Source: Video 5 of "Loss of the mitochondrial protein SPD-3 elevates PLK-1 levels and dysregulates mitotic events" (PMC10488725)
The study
The authors film early C. elegans embryos carrying spd-3(oj35), a temperature-sensitive, maternal-effect point mutation in a protein that localises to mitochondria, and compare their mitosis with that of wild-type embryos. Worms were shifted to 25 °C for 4 h before their embryos were dissected and imaged at room temperature.

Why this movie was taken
To look at the endoplasmic reticulum (ER) and the nucleus in one-cell embryos during mitosis. Left, wild type (WT); right, spd-3(oj35). Green is GFP::SP12, an ER lumen marker; the ER also surrounds each pronucleus as its envelope. Red is mCherry::histone H2B, marking chromosomes. Fluorescence confocal imaging, one time point every 15 s, 17 z-planes 1 µm apart; it is not stated whether a single plane or a projection is shown. Each panel has its own clock, apparently min:s, from 00:00; the last frame reads 04:00 left and 05:00 right. What defines time zero is not stated. Scale bar 10 µm.

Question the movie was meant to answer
How is the ER arranged, in the cytoplasm and around the nuclei, over the course of mitosis in each genotype, and does it differ between them?

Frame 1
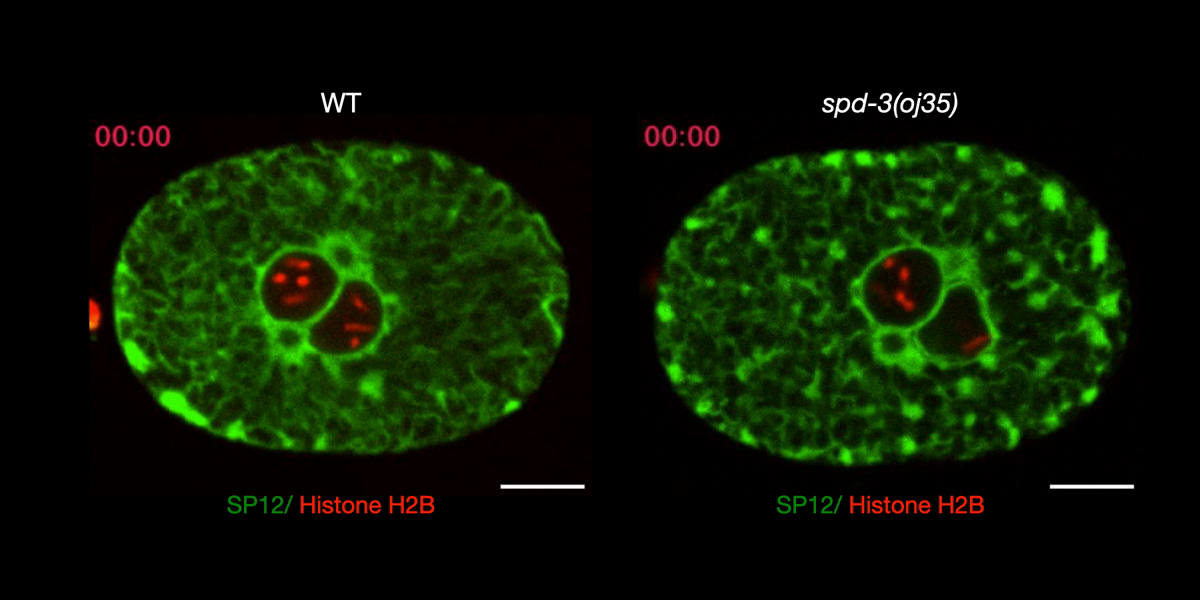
Each one-cell embryo is in late prophase, with the maternal and paternal pronuclei pressed together but still separate. The ER is one continuous membrane system: sheets and tubules through the cytoplasm, and the envelope around each pronucleus. In *C. elegans* generally, ER gathers around centrosomes and spindle as mitosis begins, and the envelope opens only partly, at first near the centrosomes. The membranes between the pronuclei are cut later, just before anaphase; if they are not, the parental genomes segregate side by side and end up in paired nuclei (PMC8956289). Because SPD-3 is mitochondrial, the comparison asks whether a mitochondrial defect disturbs this remodelling, perhaps through energy supply or ER–mitochondria contacts.

In both embryos H2B marks condensed, rod-like chromosomes, and SP12 outlines closed envelopes. ER already rings two round, ER-poor centres flanking the junction in wild type, almost certainly the centrosomes; the mutant shows one clear ring and a dense ER patch opposite. The axis through these sites stands 50–55° off the long axis in both, so rotation is incomplete.

The genotypes already differ. Wild-type ER is a fine network with a few large cortical patches, whereas mutant ER is coarser, with about twice the clump area, at the cortex and inside. One mutant pronucleus looks angular and shows a single chromosome, but others may lie out of focus.

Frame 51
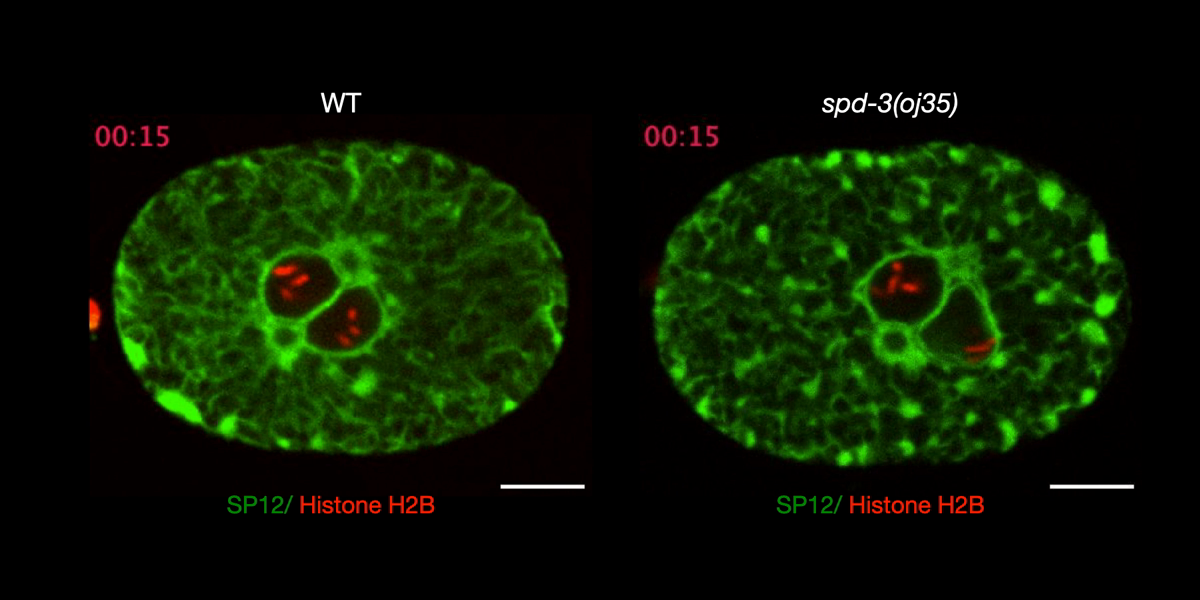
The wild-type embryo is still in late prophase, and its pronuclear complex is probably turning toward the long axis. The line joining its two ER-ringed centrosomes has tilted by roughly 10° in that direction, and the contact between the pronuclei has turned with it and flattened. In *C. elegans* generally, dynein anchored at the cortex pulls on astral microtubules to produce this rotation, though a small focus shift could contribute here. The flattened contact probably holds the two envelopes in register before they are opened.

In the mutant, the complex shows no comparable turn: the ringed centrosome and the ER patch opposite barely move. Fifteen seconds is too short to call rotation defective. The angular pronucleus still shows its chromosome material only against the far rim, and the coarse ER clumps persist, so they are not a momentary fluctuation.

SP12 still outlines every pronucleus without a visible gap, and the H2B-marked rods have changed position but remain apart, so neither embryo shows envelope opening or chromosome alignment.

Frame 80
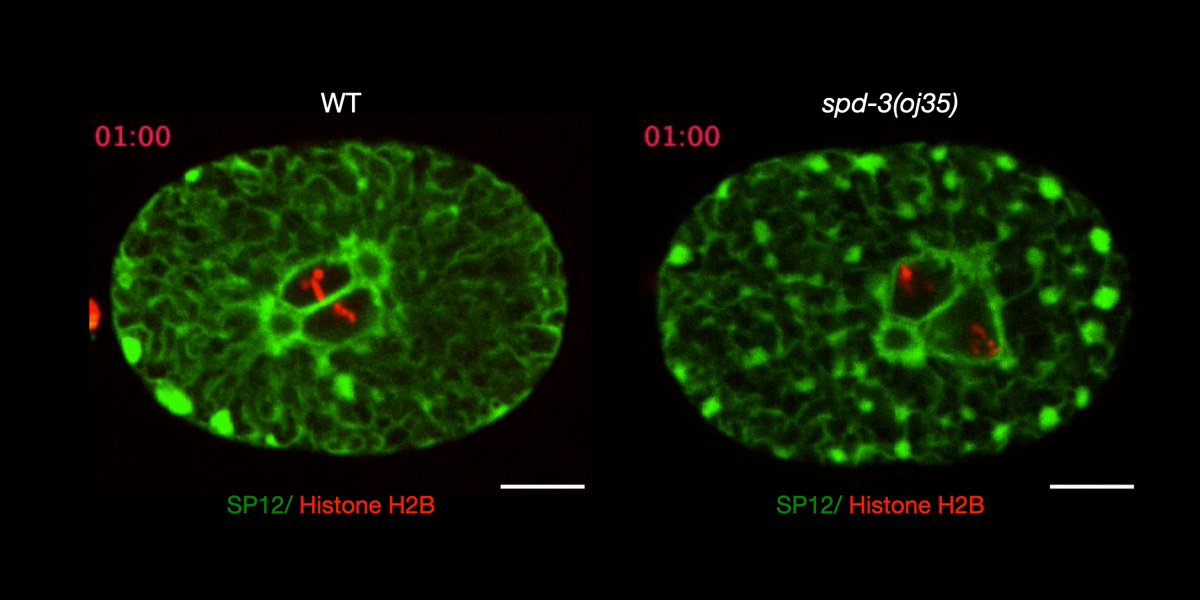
The wild-type embryo has entered prometaphase, and its two chromosome sets are congressing while membrane still separates them. The H2B-marked rods, scattered at first, now form a row on each side of the junction, roughly perpendicular to the line between the centrosomes. Spindle microtubules have therefore probably reached them through openings near the centrosomes, although SP12 resolves no clear gap. The pronuclei have narrowed across that line, which suggests loss of nuclear volume, compression by the spindle, or both. The centrosome axis has turned another 15° or so, supporting the earlier reading of rotation, and ER strands now radiate from the ringed centrosomes.

The mutant's complex barely turns. Its upper pronucleus shrinks and becomes angular, and its already angular partner turns triangular, so the envelopes are deforming, perhaps under microtubule pull. Yet the chromosomes stay against the rims far from the junction, without a shared plate. This could be failed congression or delay, as time zero is undefined. Several chromosomes now appear in the triangular pronucleus, so the earlier single one reflected focus. The ER clumps stand out more as the network between them thins, so ER is probably gathering further into clumps on entry into mitosis; wild-type ER shows no such change.

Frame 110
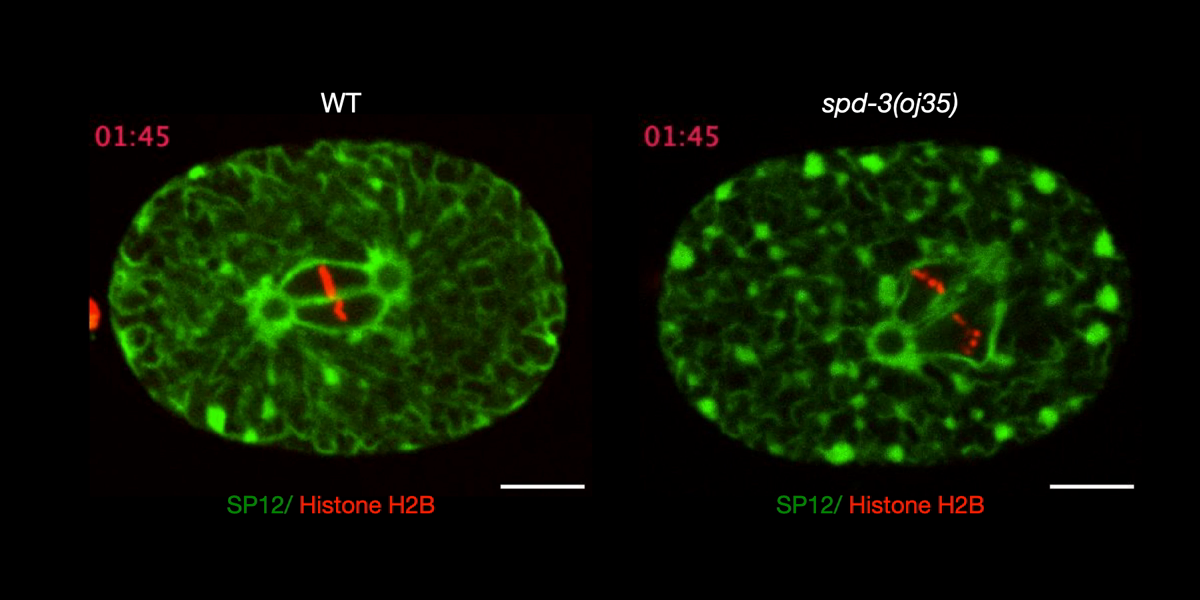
The wild-type embryo brings its two chromosome sets into an almost continuous metaphase plate: the H2B rows straighten and nearly meet at the pronuclear junction, perpendicular to the centrosome axis. SP12 still marks membrane there, thinner and fainter than before, so alignment is running ahead of full membrane removal. The axis turns another 20° or so, close to the long axis, and the centrosomes move slightly apart, consistent with a spindle under outward cortical pull.

The mutant now congresses too, making delay more likely than the failed congression raised earlier. Mainly after 01:15, its chromosomes leave the far rims and form two rows across the oblique centrosome axis, a gap still between them. ER strands run through that gap from the ringed centrosome toward the opposite ER patch, probably junctional membrane drawn along spindle microtubules. This material may be keeping the half-plates apart. The upper envelope loses its clear outline, through opening or focus, while the lower one's far side stays sharp. Rotation remains slight, and the ER clumps persist.

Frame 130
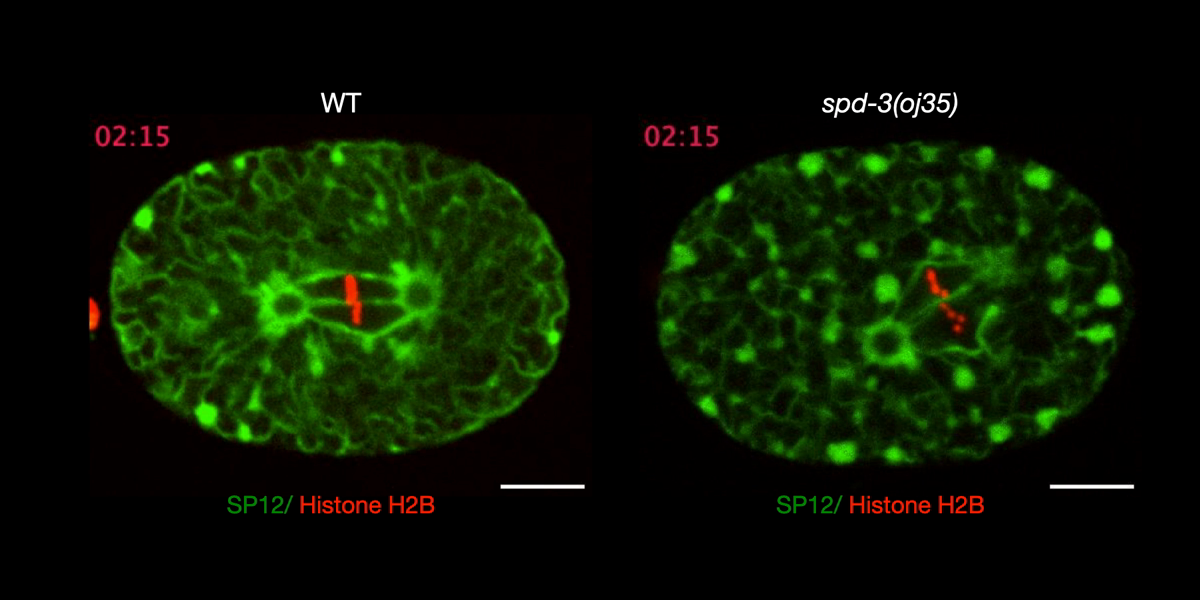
The wild-type embryo completes alignment and opens the membrane between its parental genomes. Its two H2B half-plates meet in one slightly stepped metaphase plate. SP12-marked junctional membrane still runs from each pole toward the plate, but where it crosses the plate its signal, clear at 02:00, has fallen almost to background, so a local gap has opened there. In *C. elegans* generally, this scission follows alignment and comes 10–40 s before anaphase (PMC8956289). The outer envelope still stretches between the centrosomes, as expected of partial breakdown. The centrosome axis turns another 10°, nearly onto the long axis, and lengthens by about 2 µm. The whole assembly also shifts along that axis past mid-embryo, away from an H2B-marked body outside the opposite end. That body is probably a polar body marking the anterior, so the shift fits the asymmetric cortical pulling that moves the spindle posteriorly.

The mutant's two chromosome rows also close up into a nearly continuous but more ragged line. Its junctional ER strand still crosses that line unbroken, so at most it slowed union, weakening the earlier idea of a barrier. The lower envelope's far wall shortens and curls inward, suggesting remnants collapsing as the nucleus opens. The axis stays just under 40° oblique, making impaired rotation more likely than brief lag, and ER clumps persist.

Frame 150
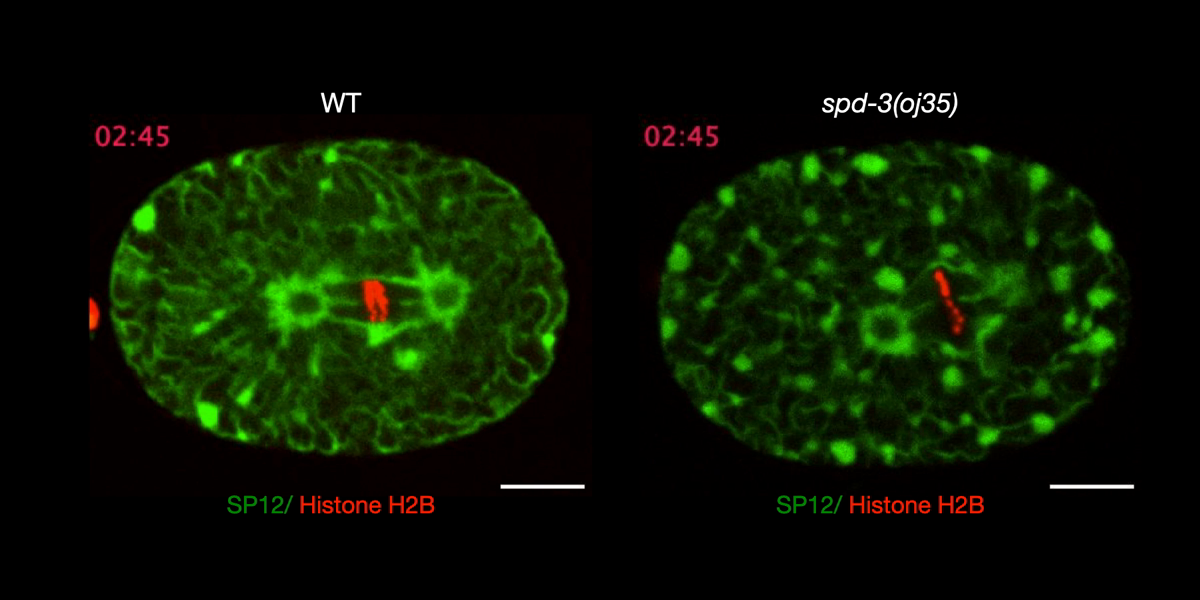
The wild-type embryo is entering anaphase. After 02:30 its single H2B plate broadens and splits into two strands, open at one end and still joined at the other, most simply read as sister chromatids beginning to part. In eukaryotes generally, separase triggers this by cutting cohesin. The gap in the junctional membrane has widened around the plate, leaving only short, faint SP12 stubs at the poles, so scission preceded the split by about 30 s. Outer membrane still flanks the spindle, bunching beside the plate. The spindle lengthens by about 1 µm and moves roughly 2 µm further along the long axis, consistent with unequal cortical pulling.

The mutant stays in metaphase, its ragged rows tightening into one line. Its junctional ER also opens at the plate, by 02:30, and is largely gone there by 02:45, so in this plane it lags wild type by only about 15 s, while its sisters have not split. The centrosome axis turns about 15° and the plate somewhat less, leaving the axis some 20–25° oblique, so slow or late rotation now fits better than a block. The opposite ER patch remains diffuse, perhaps around an out-of-focus centrosome, and clumps persist.

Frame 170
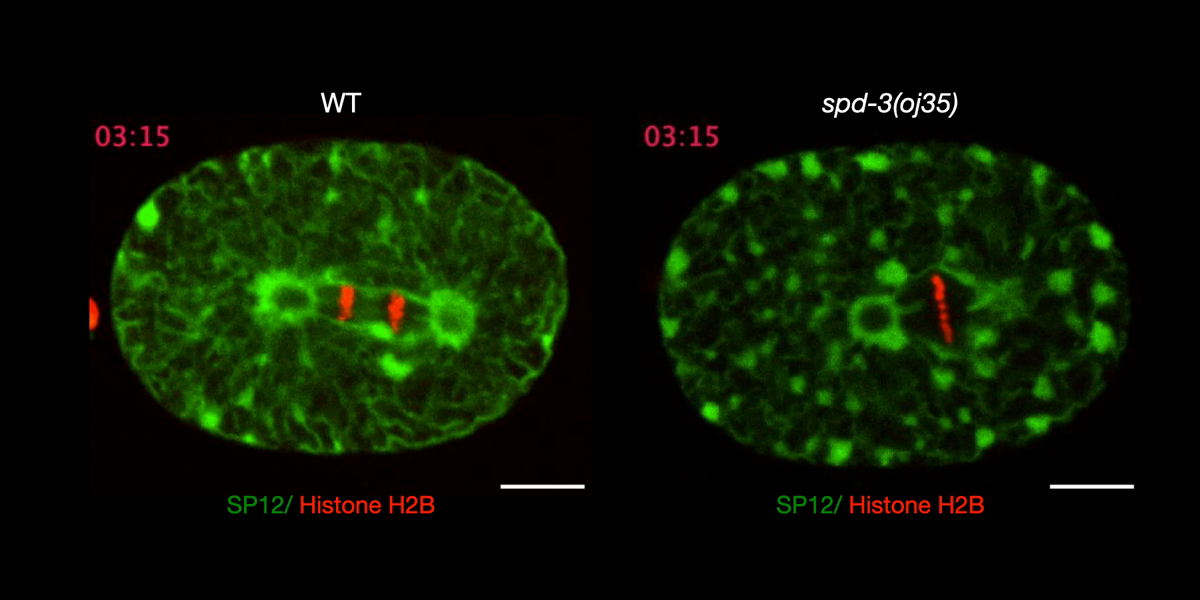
The wild-type embryo completes sister separation and is in mid-anaphase. By 03:00 the H2B strands have parted fully, and by 03:15 they stand about 6 µm apart, confirming anaphase onset. The ER-ringed poles separate by about 2 µm, so spindle elongation accounts for roughly half the added distance. The rest comes from the chromosomes nearing their poles: each set's distance to its ring centre falls from about 8 to 6.5 µm, as expected of the early anaphase A described in *C. elegans* zygotes (PMC12621997). After 03:00 the leading (presumed posterior) pole swings sideways by 2–3 µm, resembling the transverse rocking that cortical dynein drives in *C. elegans*. SP12 membrane still flanks the spindle, so segregation proceeds inside a partial ER envelope.

The mutant remains in metaphase, its chromosomes in one straight line without splitting and its spindle not measurably longer. Plate and spindle turn another 10° or so, leaving the axis about 10° off, so rotation is late but nearly completed. The opposite ER patch becomes star-shaped, supporting a second centrosome slightly out of focus. The clumps persist throughout the cytoplasm, yet they have not prevented spindle assembly or alignment.

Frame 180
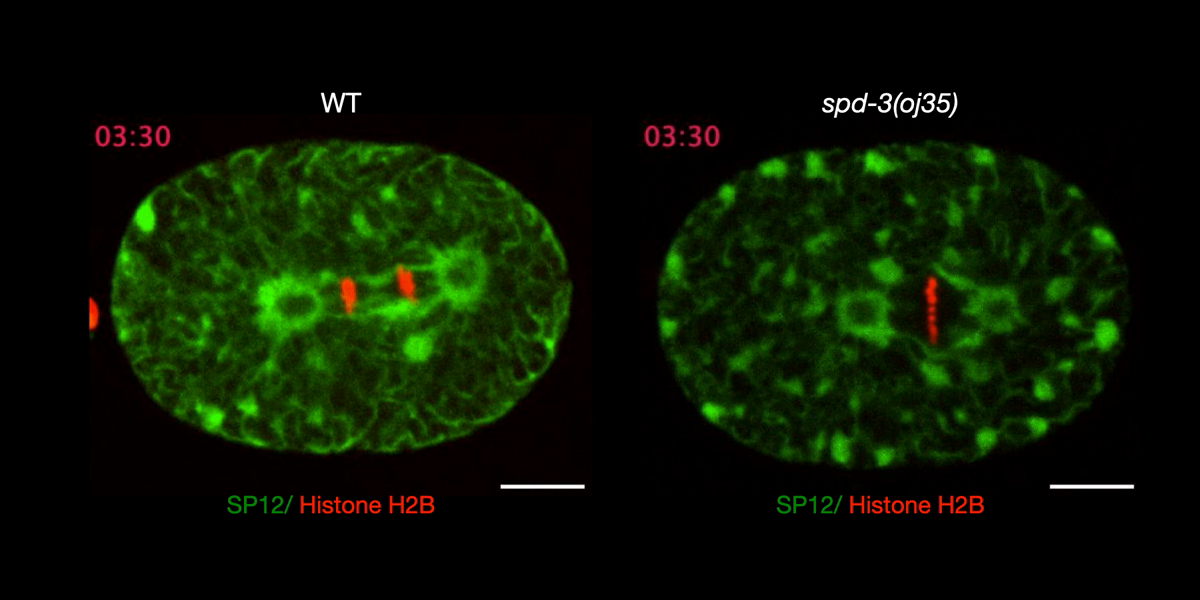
The wild-type embryo carries anaphase further as its spindle rocks. The presumed posterior pole sweeps nearly 6 µm to the opposite side of the long axis while the other pole moves only about 1 µm, swinging the axis by almost 20°. This crossing strengthens the rocking interpretation, in which cortical dynein and microtubules at opposite sides alternately win the pull. Sister sets now stand about 7 µm apart, and the spindle lengthens by about 1 µm. SP12 membrane stays attached to both poles and draws slightly closer together between the chromosome sets, so the partial ER envelope follows the spindle as it moves.

The mutant completes rotation but still holds its sisters together. Its single H2B plate now stands perpendicular to the long axis. The star-shaped patch has become a clear ER ring, confirming the second centrosome and a bipolar spindle. The apparent lengthening of the spindle by 1–2 µm may partly be focus. Anaphase is therefore later than in wild type on these clocks, but time zero prevents calling it an arrest. ER clumps persist.

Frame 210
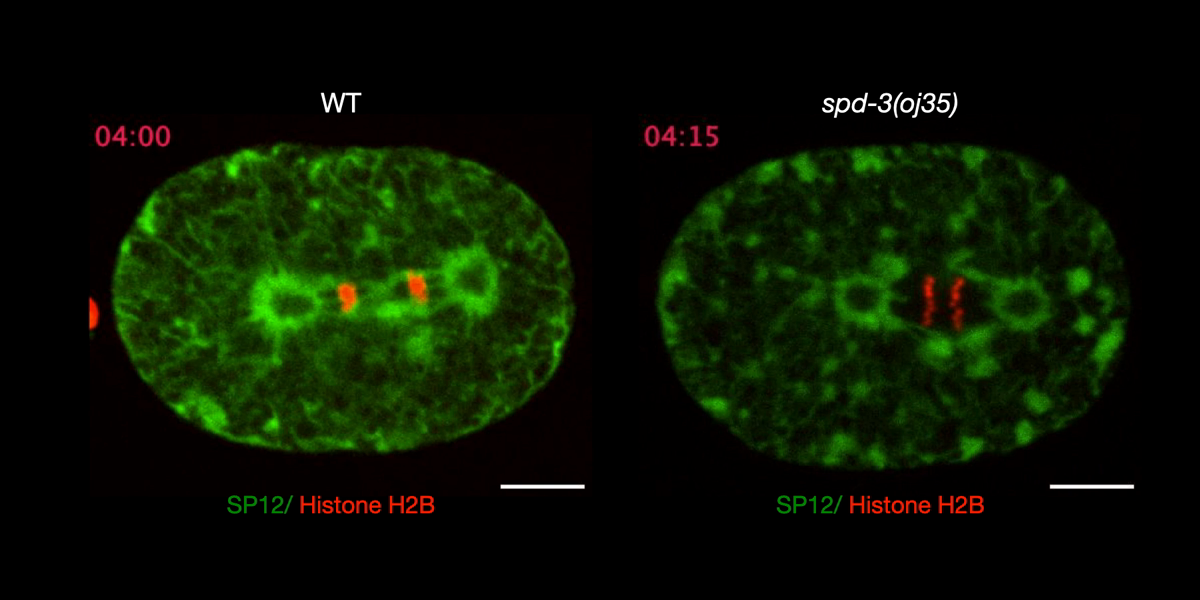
The mutant enters anaphase, which rules out the arrest left open earlier. Its single H2B plate splits between 03:45 and 04:00, and by 04:15 two parallel sister sets stand about 3.5 µm apart, with no visible bridge. The poles separate by about 3 µm while each set stays about 8 µm from its pole, so spindle elongation supplies nearly all of this distance, without the early approach to the poles seen in wild type. Anaphase onset is about 75 s later than in wild type on these clocks, although time zero may differ. The right-hand pole shifts sideways by only about 2 µm, but this soon after onset that does not yet show weak rocking. SP12 membrane flanks the spindle and rings both poles, and the ER clumps persist, so coarse ER is compatible with segregation.

The wild-type presumed posterior pole swings about 5 µm across and back by 04:00, confirming repeated rocking. Its spindle lengthens by nearly 2 µm, sister sets reach about 8.5 µm apart, and chromosome-to-pole distance barely changes, so elongation now dominates. SP12 also gathers on the sister sets themselves: its signal over the chromatin climbs by about half from 03:30 to 04:00, to nearly twice the cytoplasmic level, probably the start of envelope reassembly, although no closed rim is resolved. Wild-type recording ends at 04:00.

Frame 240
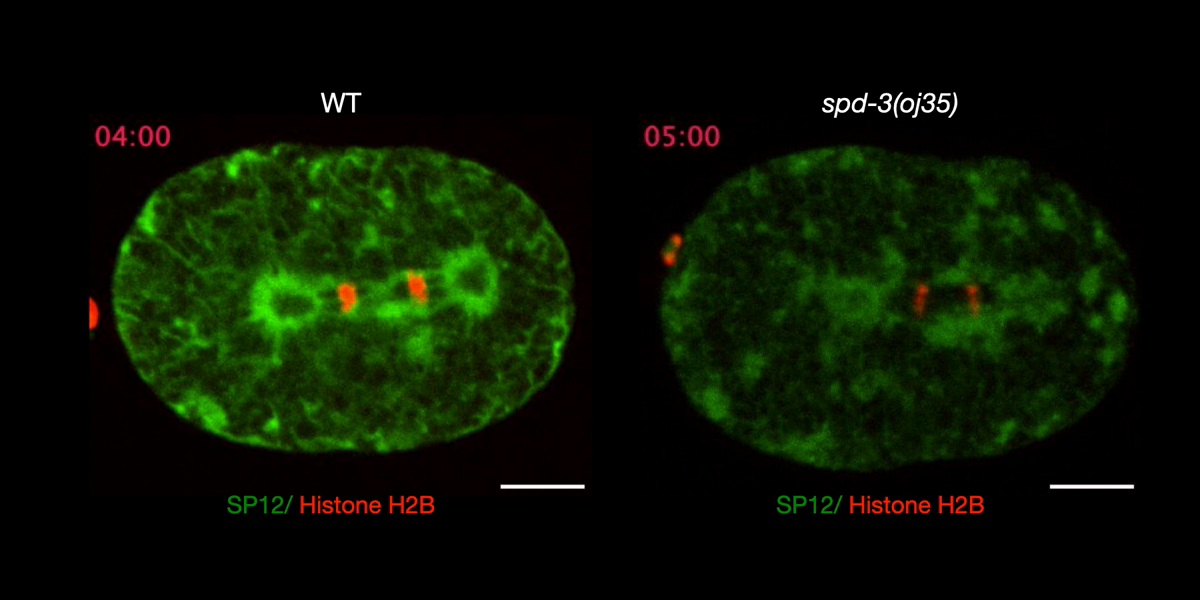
The mutant carries anaphase onward, its sister sets parting steadily from about 3.5 to 6 µm with no visible bridge. Wild type covered a similar distance within about 30 s of splitting; the mutant needs roughly a minute or more, so its segregation looks slower as well as later. Weak elongation is not the reason: the poles separate by another 2 µm by 04:45, about 3.3 µm in the 45 s after the split was first seen, as in wild type. The difference is that the mutant's sister sets stay about 8 µm from their poles. Anaphase A is therefore probably weak or missing, perhaps from altered kinetochore-microtubule shortening. The right-hand pole swings only about 1.5 µm across and back, against 5–6 µm in wild type, so rocking is weaker even though elongation is not.

H2B-marked material, probably a polar body, appears at the left end from 04:45 as the focal plane shifts, supporting that end as anterior. SP12 membrane broadens beside the midzone. SP12 over the sister sets rises only at 05:00, when blur prevents telling coating from out-of-focus ER. A shallow cortical dip above the midzone may be early furrowing, but is unconfirmed. The ER clumps soften and fewer stand out, partly through that focus shift, but some last to the end, so this embryo's coarse ER spans prophase to anaphase. The wild-type panel is frozen.

